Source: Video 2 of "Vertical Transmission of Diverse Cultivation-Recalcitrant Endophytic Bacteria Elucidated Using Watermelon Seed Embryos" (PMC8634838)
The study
The authors ask whether bacteria are associated with the different parts of stored dry watermelon seeds (seed coat or testa, perisperm membrane, embryo) and with seedlings grown from excised embryos in sterile culture. They use plating, microscopy and 16S rRNA sequencing.

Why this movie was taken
It is one of a series of live recordings of seed washes, homogenates and tissue. Here the seeds were surface-sterilized, the hard seed coat was removed and ground in sterile filtered water (50 mg per ml), and 10 µl was placed under a 22 × 22 mm cover glass. Bright field, 1000× magnification, single panel; no stain or fluorescent marker is mentioned, so colours are not a reporter. The cultivar is probably 'Arka Manik', but the caption does not say. The printed clock runs from 00:00:00 to 00:00:29, read as about 29 s. No scale bar is visible. The first and last frames show different debris; whether the stage was moved or the fluid flowed is not stated. The frames carry no labels identifying the particles.

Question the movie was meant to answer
What is present in the seed-coat homogenate of surface-sterilized seeds, and how, if at all, do the particles move?

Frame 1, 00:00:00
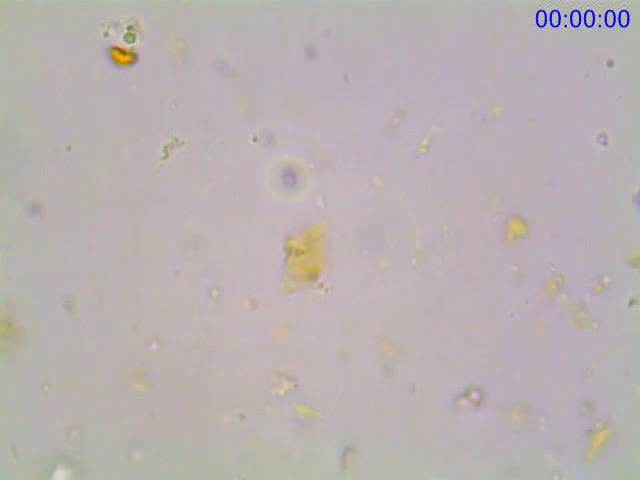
The seed coat of a mature watermelon seed is dead protective tissue, with thick, often lignified walls rich in phenolic compounds. Its cells normally shield the embryo and slow water entry, and their wall spaces and crevices could shelter bacteria. Grinding breaks this architecture open and suspends its contents in water. Surface sterilization should kill most exposed microbes, but it need not remove their dead bodies or reach cells deeper in the coat, so seeing a bacterium-sized particle proves neither life nor an internal origin.

At the start, the homogenate is a sparse mixture. The angular, naturally tinted pieces are probably torn coat walls, and the dense, strongly pigmented body may be a compact phenolic-rich fragment. Round refractile bodies beside it could be oil droplets, other cell contents or microbes. Among them lie tiny dark grains and a short, crooked string of granules, which could be clustered bacteria or aggregated debris; haloed spheres are out of focus, so their true size is uncertain.

The test is now motion. Thermal collisions should make every micron-sized particle jiggle, and flow should carry neighbours together, whereas a swimming bacterium should travel independently of them. This single frame cannot distinguish these.

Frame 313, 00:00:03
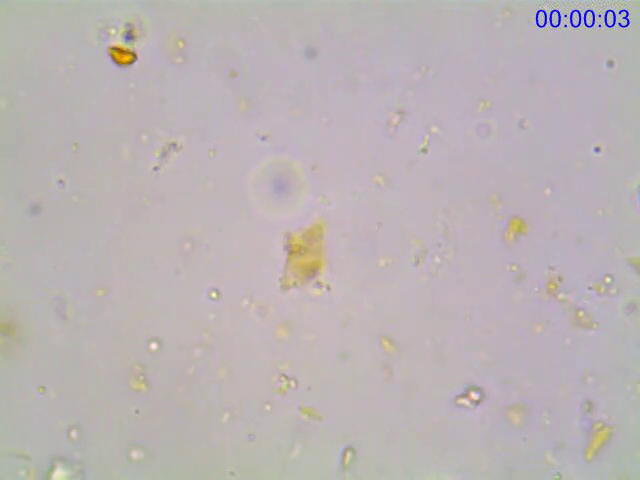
The homogenate is now showing two populations: coat pieces that stay put and small particles that wander. Over these three seconds the angular wall fragments and the pigmented body hold their positions, probably because they have settled on or stuck to the glass. The large haloed sphere beside the central fragment creeps slowly, and a dark grain farther away shifts a similar short distance the same way. A smaller granule near the sphere jitters in another direction, so a single uniform current is unlikely to explain everything. These small steps fit thermal collisions, perhaps with weak local flow; no particle I can follow makes the sustained, fast run expected of a swimmer.

Many more granules appear by the end, but the sphere's halo widens at the same moment, so the focal plane has shifted and bacteria have not multiplied. The crooked string stays together, which suggests its granules are bound, but does not distinguish clustered cells from debris. Nonmotile living bacteria remain possible.

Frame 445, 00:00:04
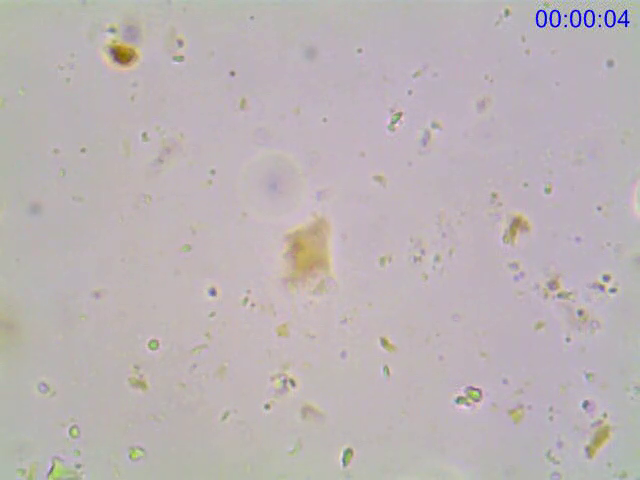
The homogenate is holding nearly still while the focus moves through its depth, which reveals how its contents are layered. Many granules scattered across the field turn together from pale specks into sharper dark grains, while the central coat fragment and the crooked string blur. The granules therefore probably share a layer, perhaps settled on or near a glass surface, with the coat piece extending to another level. Their growing number again reflects focus, not growth or release.

Several sharpened bodies are short and elongated or paired, including those beside the coat fragments toward the right side. They could be rod-shaped or dividing bacteria, but wall slivers and touching storage granules can look alike without a stain.

Over about a second, most granules that I can follow keep their places, and none makes a directed run. The large sphere shifts slightly early, then stops as its halo widens, so part of its apparent creep may be defocus rather than flow. Surface-attached, nonmotile or dead cells all remain possible.

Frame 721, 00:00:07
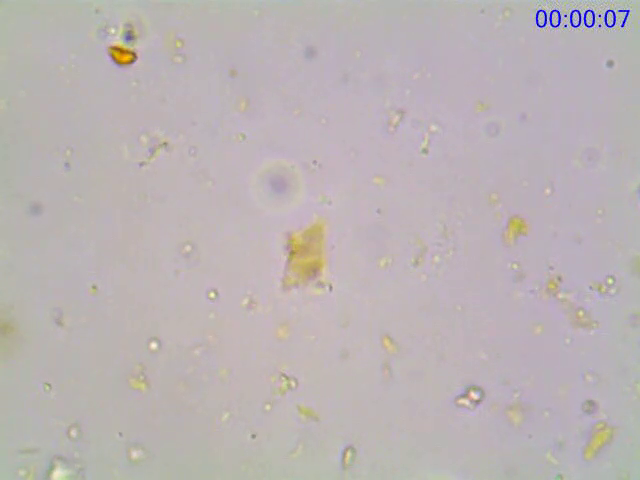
The homogenate still shows mostly passive matter, but two small bodies near the central coat fragment move independently of it. A granule above the large haloed sphere barely moves for about a second, then drifts sideways, from a blurred ring to a sharp, two-lobed grain and on to a bright-centred one. Its distance from the sphere changes little, and the sphere creeps slightly the opposite way while the coat fragments stay put. A uniform current cannot explain opposed paths. Thermal jostling could, as could fluid moving differently at different depths, or weak swimming. Beside the fragment's upper corner, a small branched string turns about without leaving, as a loosely tethered or freely tumbling aggregate would. Without a scale, and with no fast run or turn, I would not call either motile.

After about the first second, the focus returns toward its starting level. Many granules lighten from dark to bright, so refraction rather than pigment makes much of their contrast, as expected of bacteria, oil droplets or storage granules alike. The pigmented body turns translucent amber, consistent with tinted coat material. The crooked string resharpens as one unit, supporting bound granules but not identifying them. The dwindling dark grains reflect focus, not loss of cells.

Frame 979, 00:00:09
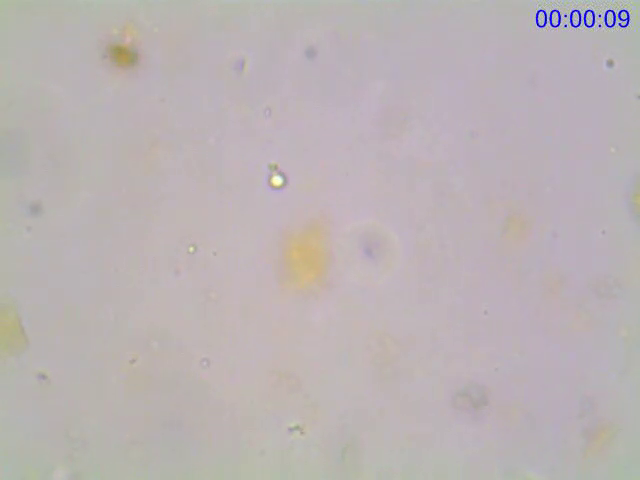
The homogenate is suspended through a deep film of water, and the focus now leaves the granule-rich layer for a sparser one. The central coat fragment, the crooked string and most granules fade together over about two seconds, so they have gone out of focus rather than dispersed.

The haloed sphere contracts steadily into a compact, bright refractile body, correcting my description of it as large. If the coat debris has settled, this body lies higher in the film, as a buoyant oil droplet would, though a suspended microbe or other cell content remains possible. Another coat piece at the left edge sharpens too, so this level is not exclusively droplets.

The body barely shifts, but a tiny companion swings from one side of its top toward the other, probably by thermal jostling, whether loosely attached or merely nearby. Nothing I can follow swims away. A few dark spots stay unchanged throughout the refocusing and are probably dirt in the optics, not cells.

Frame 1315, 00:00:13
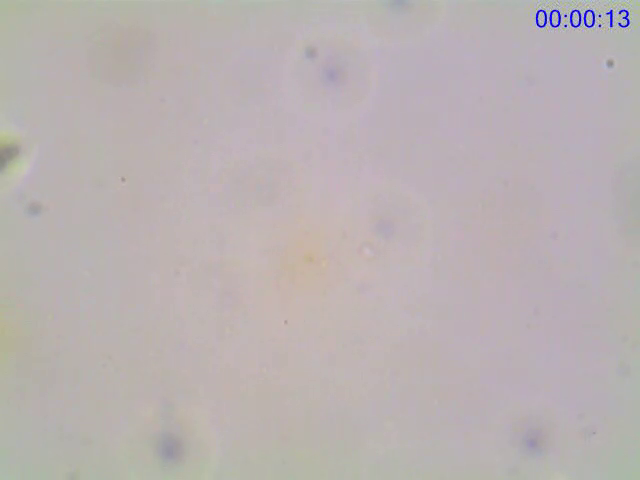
The homogenate is spread through the film's whole depth, and the focus keeps travelling away from the coat-debris layer. The pigmented piece and central fragment fade to a tint. The haloed sphere beside the fragment repeats its neighbour's sequence: it contracts into a dark ring, then a bright core, then fades to a faint ring. Both therefore bend light like small lenses, as oil droplets would, though round cells or spores could too. More blurred bodies emerge at levels farther from that debris, including a dense one sharpening at the left edge, perhaps another coat piece.

Single granules come into focus at different levels, and some flip between dark and bright in place. My earlier single granule layer was thus too simple: many settle, but others probably stay suspended by thermal motion.

The second sphere holds its place for about three seconds, so it is probably large or stuck; the first seems to drift slightly while blurring. No granule I can follow swims away. Few stay in focus long enough to judge, so motile bacteria are not excluded.

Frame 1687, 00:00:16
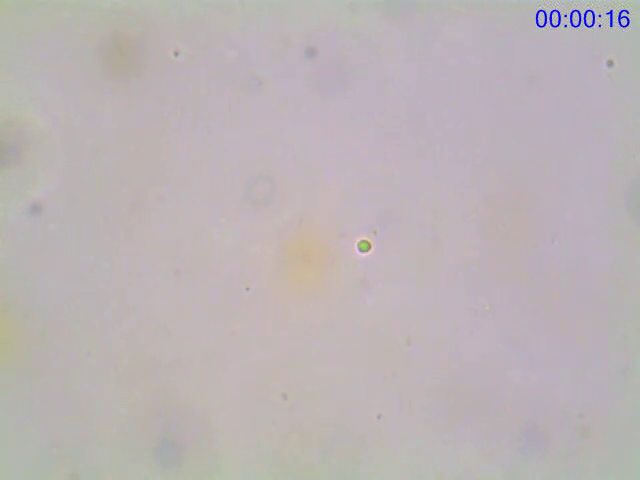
The homogenate turns out to hold larger bodies at both ends of the film's depth, with small grains suspended between. As the focus briefly reaches its far extreme, the body at the left edge resolves into a cluster of dark-rimmed, refractile lobes, at least one short and rounded. It lacks the amber tint and ragged outline of the coat fragments, so it is more like a clump of droplets, granules or cells than a piece of wall. Several round, dense bodies sharpen with it and then fade in place. Lying at about the same level, they may be attached to or resting against one glass surface. Bodies that bend light like lenses therefore lie at several levels, which weakens my idea that depth separates buoyant droplets from settled debris.

The focus then returns, and the sphere beside the central fragment replays its sequence backwards: a bright core, then a compact dark-rimmed disc, almost exactly where it vanished. It therefore stayed intact and nearly immobile, as a stuck droplet or round cell would. Its tinted interior is probably colour fringing, not pigment.

Between these levels, single grains appear and vanish. Two that I can tentatively follow shift slightly in different directions, fitting thermal jostling; none makes a run that would identify a swimming bacterium.

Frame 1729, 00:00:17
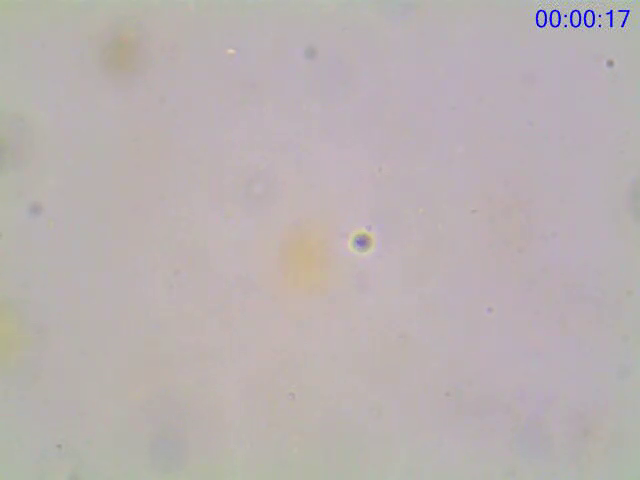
The homogenate remains a set of intact, passive bodies as the focus climbs back toward the central coat fragment, whose tint strengthens. The sphere beside it changes from a compact, dark-rimmed disc to a dark core with a widening bright halo. It is again acting as a small lens, so this is not swelling or leakage.

The sphere also shifts by a fraction of its diameter. A faint ring nearby and a short, rod-like granule drift in roughly the same direction, so weak flow or a sideways image shift during focusing explains this better than self-propulsion. My suggestion that the sphere is stuck is therefore less secure. A tiny grain stays close to its edge throughout, changing its position only slightly; it may be loosely attached, or simply jostling nearby.

The rod-like granule fades without making a run. It could be a bacterium, but equally a wall sliver. Other grains appear or disappear near where they lie, which reflects their different depths.

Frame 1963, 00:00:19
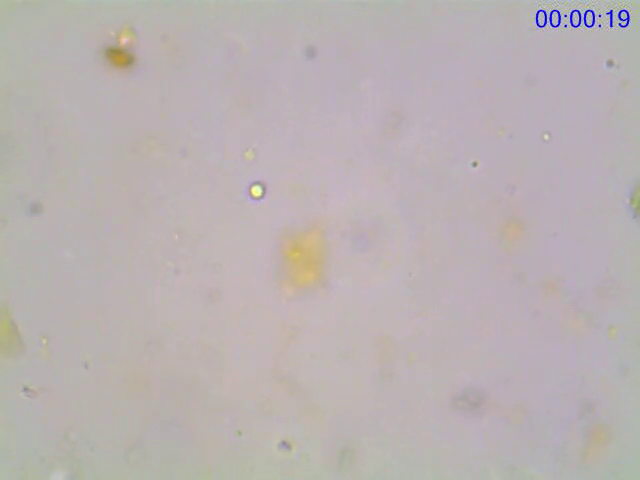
The homogenate keeps its layered arrangement as the focus returns toward the main coat-debris level. The central wall fragment begins to regain its outline and internal bright points, though it is still blurred, and the pigmented body partly sharpens to amber beside its refractile neighbour. Both stay put, as settled or stuck debris would.

The faint ring I mentioned earlier turns out to be the first sphere out of focus: it condenses into a bright spot, then a bright core with a dark rim, almost without moving. Meanwhile the sphere beside the fragment spreads into a pale halo at nearly the same place. Both therefore persist intact at different depths, and they behave as lenses, like oil droplets or round cells; any flow here is weak.

A pale companion above the first sphere keeps its spacing for about a second, which could mean attachment or slow diffusion. A granule near the lower edge turns from bright to dark while shifting only slightly, consistent with refocusing plus thermal jostling. No granule I can follow swims, though many remain in view too briefly to exclude it.

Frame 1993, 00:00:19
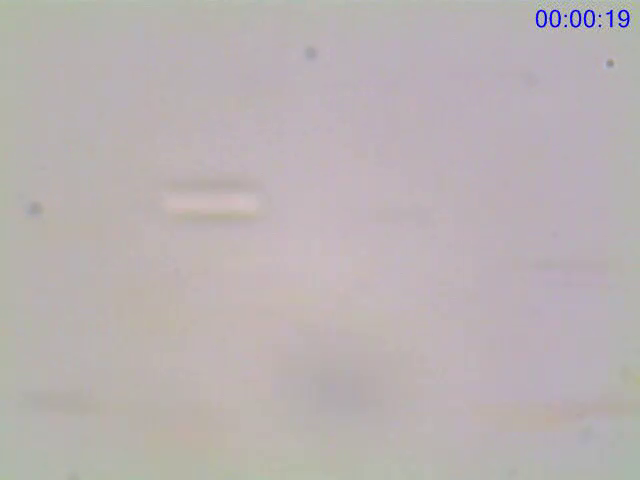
The homogenate itself is probably not moving here; the slide is being carried to a new area. The pigmented body, the central wall fragment, both refractile spheres and the granules all leave in the same direction, first slowly, then fast. The fragment and a newly arriving refractile sphere keep nearly constant spacing, even when the motion briefly slows. Flow would leave material stuck to the glass behind and carry different depths at different speeds, and swimmers would not share one path. The few dark spots that stay put are therefore in the optics, as I suspected, not cells.

The long, bright rod is that new sphere smeared by the motion, so it is not a rod-shaped bacterium. Before smearing, its bright centre and dark rim fit an oil droplet or another round refractile body. The broad, dim patch following it is probably out-of-focus debris. While the slide moves, neither thermal jostling nor swimming can be judged.

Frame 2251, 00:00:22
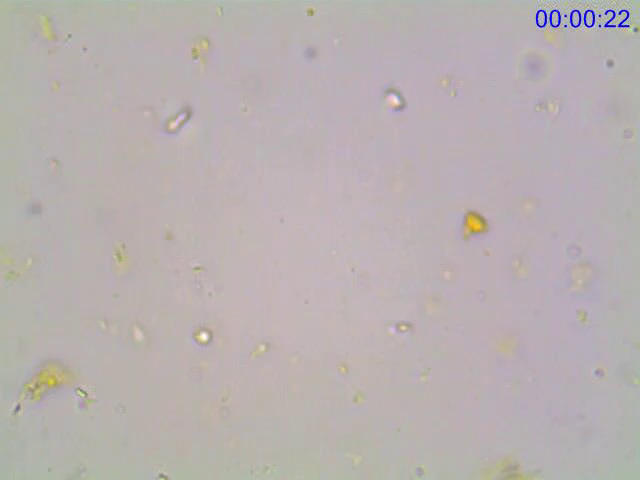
The homogenate in this new area contains the same kind of mixture: torn coat tissue, refractile bodies and loose small bodies, some distinctly rod-shaped. Over about two seconds, focusing turns a vague tinted patch into a ragged wall fragment, and a sphere gains a bright core and dark rim, again behaving like a small lens. A larger, elongated refractile body sharpens without changing its tilt, so it is a real shape, unlike the earlier smear.

The most informative bodies are two short rods flanking the wall fragment. One sits at the tip of a thin, beaded strand that runs out from the fragment, and it pivots there without leaving, as a tethered rod would. The other lies free of any visible strand on the opposite side; it turns from level to tilted or foreshortened and brightens. Both movements fit thermal wobble plus refocusing. They are good candidates for bacteria, but wall slivers could look alike.

The fragment, its rods and the elongated body then shift together and an amber piece enters, so the slide moved again. I see no independent run, so life and motility remain unproven.

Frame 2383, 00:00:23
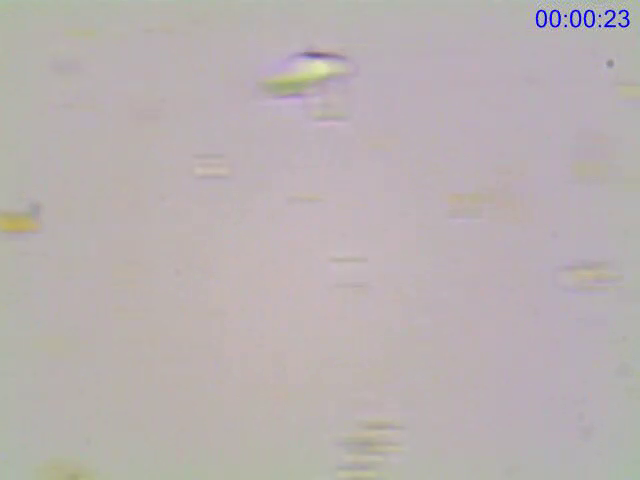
The homogenate stays essentially passive for most of this interval, and the contrast between large and small bodies fits thermal motion. The torn coat wall, the amber piece and the elongated refractile body keep their places and tilt, as settled or heavy matter would. Beside the wall fragment, the free candidate rod swings back and forth by roughly 25 degrees without leaving, while the other stays at the tip of its strand. An elongated granule beyond the nearby sphere shortens to a compact spot, perhaps by turning end-on or shifting in focus. A living, nonmotile bacterium, a dead one or a wall sliver could all behave this way; I see no directed run.

Then the slide is moved again: the amber piece, a blurred sphere and the coat debris at the lower edge jump the same distance the same way, although they lie at different depths. Flow would probably have separated them. A large refractile body is newly in view, but its stretched shape is motion smear, as are the parallel streaks, which are not rod-shaped bacteria.

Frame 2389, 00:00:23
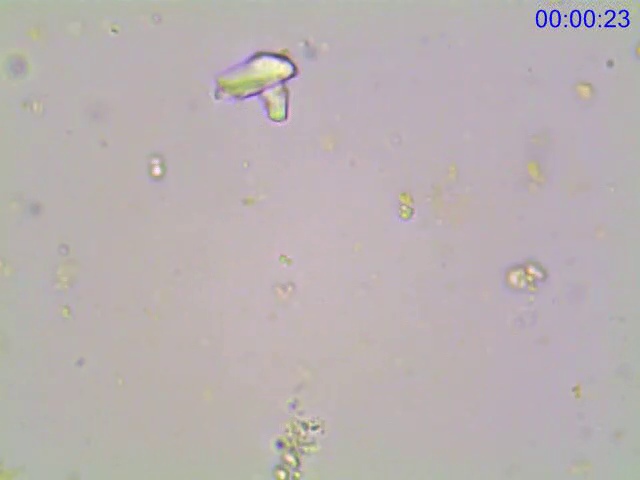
The homogenate has come to rest in a new area, where sharp-edged coat debris lies among loose and clustered granules. As the slide stops, everything makes a last small shift together, so nothing has moved under its own power. The large refractile body is truly elongated, contrary to my earlier note, with a shorter prism-like piece against its side. Its straight edges and clear interior suggest a shard of thick, stiff wall or a mineral crystal; calcium oxalate occurs in seed coats of other plants, but polarised light would be needed to test that here.

The parallel streaks resolve into discrete bodies: a pair of bright spots within one dark outline, a small doublet, and a clump of round, refractile and finer grains. Pairs could be dividing bacteria or touching droplets; the clump could be spilled cell contents held by wall mucilage, or a bacterial cluster. Too little time has passed at rest to judge jiggling or swimming.

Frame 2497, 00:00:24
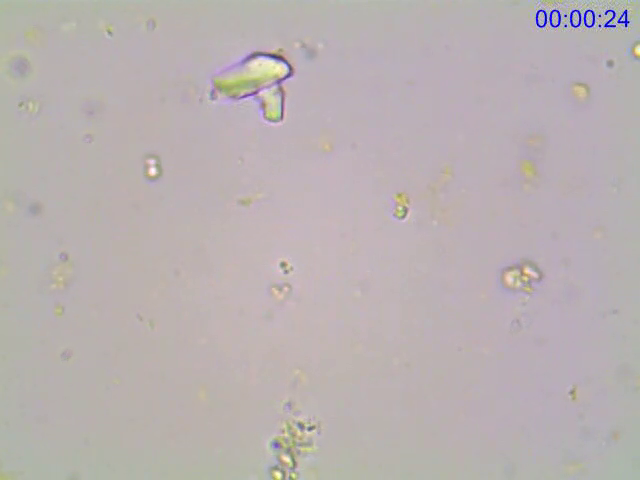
The homogenate is now at rest long enough to show thermal motion sorting its contents by size and attachment. The stiff shard, the bright pair and the larger clumps keep their spacing and tilt, sharing only a slight shift that the dark spots in the optics do not follow, so the slide probably crept. Against that frame, a small two-lobed body near the centre moves a short way and turns, staying together while its paler lobes become separate dark grains. It is probably a freely tumbling aggregate, though bacteria stuck together remain possible.

Beyond the bright pair, a single grain slides outward, darkens and looks briefly elongated, then becomes a pale ring and slows. It is therefore moving in depth or being refocused, not changing form. A granule farther below drifts much the same way, so weak local flow may contribute, but another nearby moves differently. None sustains a run, and the large granular clump sheds nothing I can see; nonmotile or dead bacteria still fit.

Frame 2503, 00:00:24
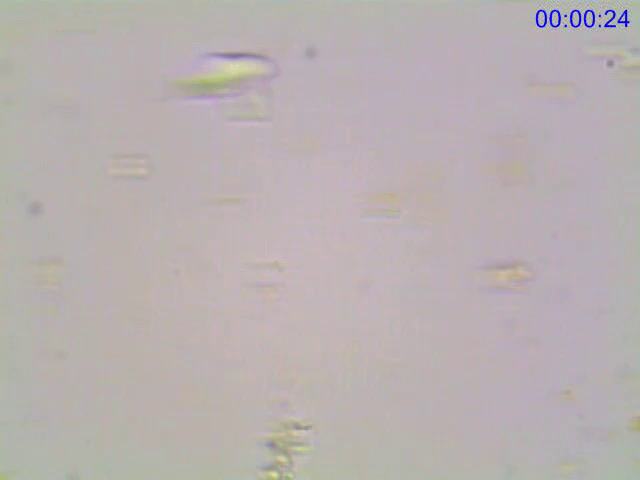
The homogenate is probably passive here, because the slide is being moved again. The stiff shard with its attached piece, the bright pair and the loose granules all shift the same way at once and smear along that direction, while the dark spots in the optics stay fixed. Swimmers would not share one heading, and flow should not carry settled debris and free grains alike.

The granular clump and a grain near the lower edge move and smear much less than material higher in the field. The camera probably recorded those rows at a slightly different moment, so this is weak evidence for local flow or for the clump being anchored. The bright pair becomes two parallel streaks because its two spots travel side by side; these are not rod-shaped bacteria.

The rest period was therefore brief. It showed jostling and tumbling but no directed run, and while the slide moves, motility and thermal motion cannot be judged.

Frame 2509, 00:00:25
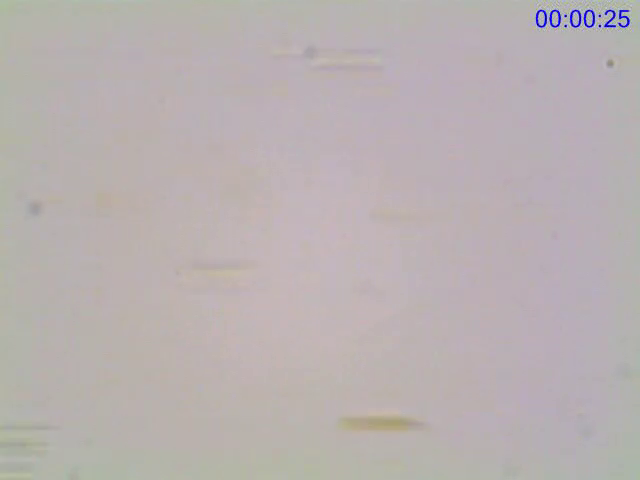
The homogenate is still being carried along with the slide, now faster, so this interval says nothing about whether anything in it swims. The stiff shard, the granular clump and a mid-field refractile body first travel nearly the same distance the same way. My earlier hint that the clump was anchored or in a different flow is therefore wrong; it keeps pace with the rest. The shard then leaves the area and the clump reaches its edge.

A strongly tinted amber body enters near the lower edge, probably another torn piece of phenolic-rich coat wall, since it keeps its tint while streaking. Its slender, pointed outline lengthens with the speed, so its true shape is unknown, and the pale parallel lines are likewise smeared bodies, not rods or filaments. Fewer granules are visible because smearing spreads their faint contrast into the background and others have left the view, not because cells have lysed or dispersed.

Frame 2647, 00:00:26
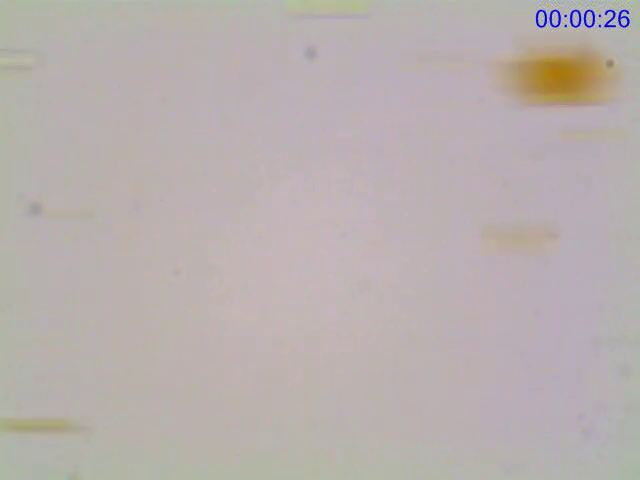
The homogenate rests briefly in another area, and its small bodies again behave like loose matter in water rather than swimmers. The amber piece resolves into a compact tinted lobe with a darker, tapering end, so its pointed outline was partly real. It is probably torn coat wall with bound phenolics. The upper pale streaks prove to be bright round bodies, one with tinted debris against it, and these could be oil droplets or other cell contents.

Coat pieces, clumps and bright spheres keep their spacing, while a ringed sphere near the right edge creeps slightly past its neighbours. A tiny grain below it drifts much the same way, but unevenly. Weak local flow plus thermal jostling explains this more simply than swimming. Two small bodies below the refractile clump stay close together and darken with little displacement; they could be bacteria or granules.

Then the slide moves again, carrying everything one way and bringing in a large, strongly pigmented body, probably phenolic-rich coat. Just over a second at rest cannot exclude slow or rare swimmers.

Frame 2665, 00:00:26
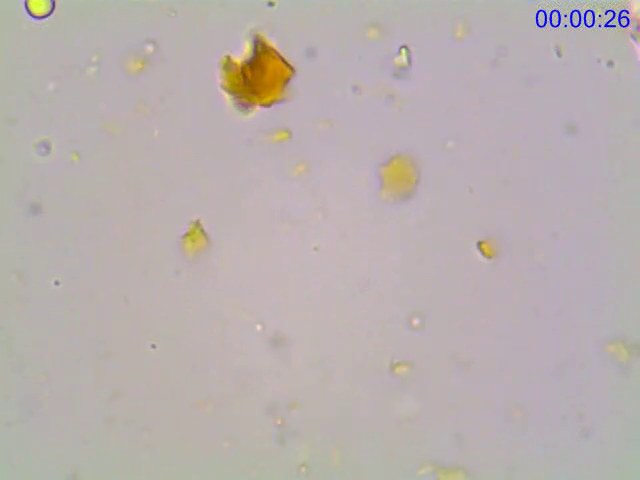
The homogenate comes to rest in another area as the slide decelerates: the pigmented body and the paler pieces around it slow together with nearly constant spacing, so neither flow nor swimming is needed to explain their movement. The large body resolves into a jagged, faceted chip with a paler flap at one edge, which supports my reading of it as torn seed coat. Its straight breaks suggest that grinding fractured stiff, probably lignified wall rather than soft cell contents. The chip is deep amber where it is bulky, while the wedge and the roughly polygonal plate nearby are paler, as expected if bound phenolics colour thinner wall less. Some tint in the smallest refractile bodies, and in the round one at the upper edge, may be colour fringing.

The small dark grains and pale granules reappear because smearing has stopped, not because anything was released. Some are small enough to be bacteria, but the homogenate has been still too briefly to show jiggling or swimming.

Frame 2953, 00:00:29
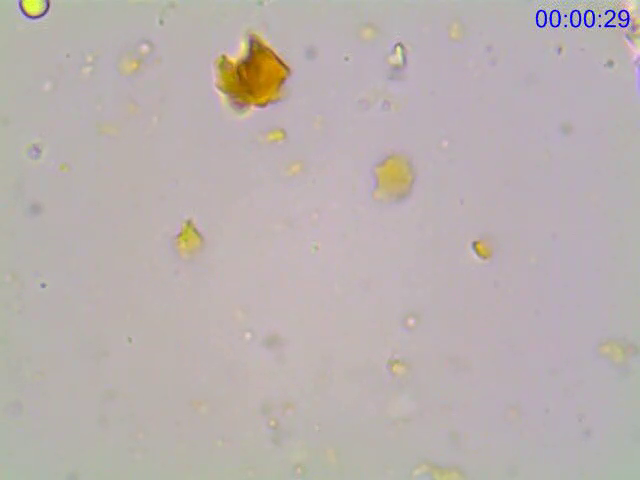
The homogenate finally rests for nearly three seconds, and its smallest bodies move independently of the coat debris, as thermal motion predicts. The faceted chip, the polygonal plate and the wedge creep together with nearly fixed spacing and slow down as they go, probably because the slide is still settling after its last move. Against them, two dark grains in the lower left wander farther. One covers most of its distance in the first second and then hovers, while the other moves more steadily sideways, dimming and reappearing as its depth or tilt changes. A small body near the bright shard heads the opposite way, toward the plate, darkening into an elongated outline and then paling to a ring, probably by tumbling and changing depth. These differing paths argue against uniform flow alone, though weak local flow may add to the steadier one.

Nothing I can follow makes a fast directed run. The ground coat thus contains bacterium-sized bodies, but this movie cannot separate nonmotile or dead bacteria from cell debris, nor exclude slow swimmers; staining or culture would be needed.

